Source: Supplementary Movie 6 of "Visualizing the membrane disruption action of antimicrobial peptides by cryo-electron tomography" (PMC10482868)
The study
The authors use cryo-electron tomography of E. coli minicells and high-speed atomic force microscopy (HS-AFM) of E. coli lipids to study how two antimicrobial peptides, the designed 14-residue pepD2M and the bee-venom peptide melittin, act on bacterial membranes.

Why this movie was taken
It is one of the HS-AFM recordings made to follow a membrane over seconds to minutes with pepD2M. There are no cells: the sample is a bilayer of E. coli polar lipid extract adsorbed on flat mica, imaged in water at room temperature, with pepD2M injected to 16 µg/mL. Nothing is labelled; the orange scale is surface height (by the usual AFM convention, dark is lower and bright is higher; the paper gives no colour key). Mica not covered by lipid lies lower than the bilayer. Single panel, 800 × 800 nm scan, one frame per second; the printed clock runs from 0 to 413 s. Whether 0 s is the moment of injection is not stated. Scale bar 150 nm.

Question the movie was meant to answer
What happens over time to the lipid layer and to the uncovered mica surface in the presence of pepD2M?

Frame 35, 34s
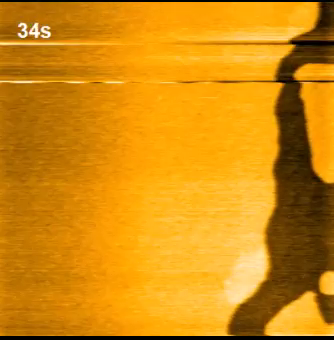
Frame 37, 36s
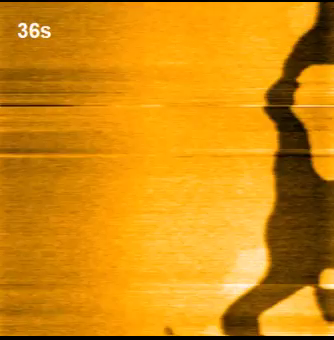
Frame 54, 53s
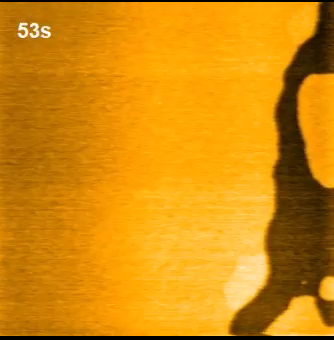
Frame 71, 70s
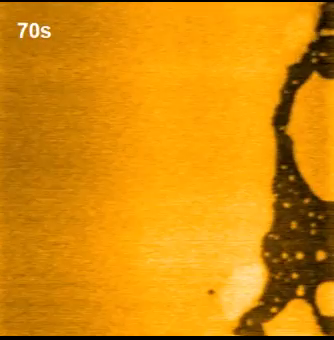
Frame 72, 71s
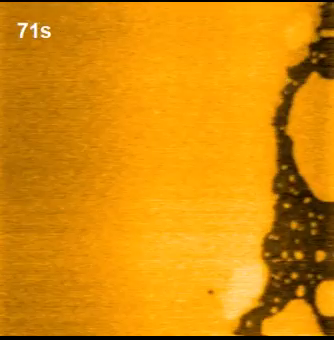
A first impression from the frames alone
Bilayer rims change from smooth and self-rounding to angular and arrested, across the particle burst. Frames: before about 60 s the membrane behaves as a fluid with effective line tension. The disc is round, the adjoining patch bows smoothly, and the island that joins the lower patch at 32 s is visibly blunted within about 2 s. From about 70-83 s, rims in the same field are jagged, islands are polygonal and notched outlines last for tens of seconds. Established: line tension in a fluid bilayer should round such nanometre-scale shapes quickly unless something opposes it. Inference: effective line tension fell (peptide lining the rims) or friction with the support rose (peptide between lipid and mica), as a change of state rather than just more lipid. One caution: the main rim was already scalloped and fairly immobile at 0 s, so some pinning predates the switch. The notes describe both behaviours but do not treat them as a timed transition.

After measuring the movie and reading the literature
Membrane edges turn jagged as deposits arrive
In one recording of bacterial lipids with an antimicrobial peptide, two lipid patches kept or regained rounded outlines until particles landed in the gap between membranes; new film then rushed in and the edges became notched, but the large sheet's edge was never self-rounding and kept changing afterwards.

The cause of this change cannot be tested here: there is no peptide-free run, injection time, rinse or calibrated height, and the switch appears in one movie only. What can be tested is the shape of the edges.

The first reader described rims that are smooth and self-rounding until about 60 s, then angular and arrested. A shape change at 70-73 s is clear. Main-rim roughness is 2.1 nm early, dips to 1.8 in frames 56-61, ramps from frame 65 and steps from 3.3 to 5.3 nm at frame 73, in step with a burst of mica loss peaking near 7,900 nm2/s.

The description before the change needs narrowing. The large sheet's rim was frozen in its scallops from the first seconds (profile correlation 0.985 between frames 2 and 58). The upper patch stayed concave until frame 48 and then rounded, its hull deficit falling from about 440 to 100 nm2. A bulge at frame 55 relaxed in about 4-5 s. The island joining at 32 s lost its waist within one frame, but its tip broadened over about 20 s.

The description after it also needs narrowing. Two of two new shapes followed did not relax: a cusp from frame 70 to 76 and a finger from 74 to 90. Islands of the same size became less circular, but only one to four could be measured per frame. Against arrest, the main rim was less static afterwards than before (correlations 0.89-0.95).

I favour, at under even odds, a deposition burst that supplies poorly fusing film and crowds the gap. Fronts visibly leave gaps around particles, and new fill is slightly darker than old bilayer in 11 of 12 non-independent comparisons. Lower line tension, higher friction and plain crowding all remain open. Rims advance fastest as they turn jagged, which speaks against friction alone.

Other movies cannot show the switch (0 of 3 testable). Melittin Movie 9 keeps a slowly changing network; Movie 5 is mixed.

The paper reports only gradual deposition on mica and Fig. 4d stills. Their clock seems to lag the movie by about 40 s, near scan noise at 34-40 s, so injection may lie there; but islands were growing earlier, which weakens that inference. The nearest opened paper, on Pep-1, already joins edge action, reduced line tension and mica-held shapes. What remains is the timing in a single field.

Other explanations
1. Line tension falls because peptide lines rims (about 20%). For: 2 of 2 sharp shapes persist; published reasoning for other peptides. Against: not measured; pinning gives the same outlines.
2. Friction or pinning on mica rises (about 15%). For: cusp and finger persist; pinning existed already. Against: rims advance fastest (7,932 nm2/s) just as they turn jagged, and the main rim moves more afterwards.
3. Crowded growth alone, no change of material (about 15%). For: gaps follow particles; islands are polygonal where crowded; circularity test does not control crowding. Against: the cusp and finger do not relax; fill looks slightly darker.
4. Scan or tip effects as main cause (about 5%). For: the first particles lie in a horizontal row and several new edges at frames 73-80 are horizontal. Against: later non-horizontal outlines persist. No low-force control, so tip assistance is not excluded.

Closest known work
Nearest opened: PMC12735085 (Pep-1, AFM of bilayer patches on mica; passages). Same: action at patch edges, worm- and disc-like fragments, proposed reduction of line tension at edges, and mica adhesion keeping shapes static. Differs: erosion not infilling, POPC-based lipids, no second-scale switch. It cites Henderson 2016 (line tension reduction by AMPs) and PG-1 on DMPC patches; neither opened.
PMC10672887 (CM15 on E. coli polar lipid extract on mica; passages): same lipid and support; no rim switch in the passages read.
PMC8465339 (indolicidin on egg PC on mica; passages): blurry edges and smoothing over time; no rounding-to-angular switch in the passages read.
PMC11295182 and PMC7725780: search openings only, not opened.
Left as new: only the timing, a rounding stage of two patches followed by notched outlines during a roughly 5 s infilling burst, in one movie.

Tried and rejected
Drift or splice as cause of the switch: rejected. Island size alone: same-size comparison argues against it, but n = 1-4 and one island before. Unmatched fill-height comparison: differences up to about 14 grey levels shrank to 2-9 once distance was matched. Rim displacement: goes against arrest of the main rim; reported, though inflated by fjord switching. Movie 5 as a repeat of arrest: withdrawn, since its hole grows and refills. Figure panels could not be read by script, so clock matching is by eye.

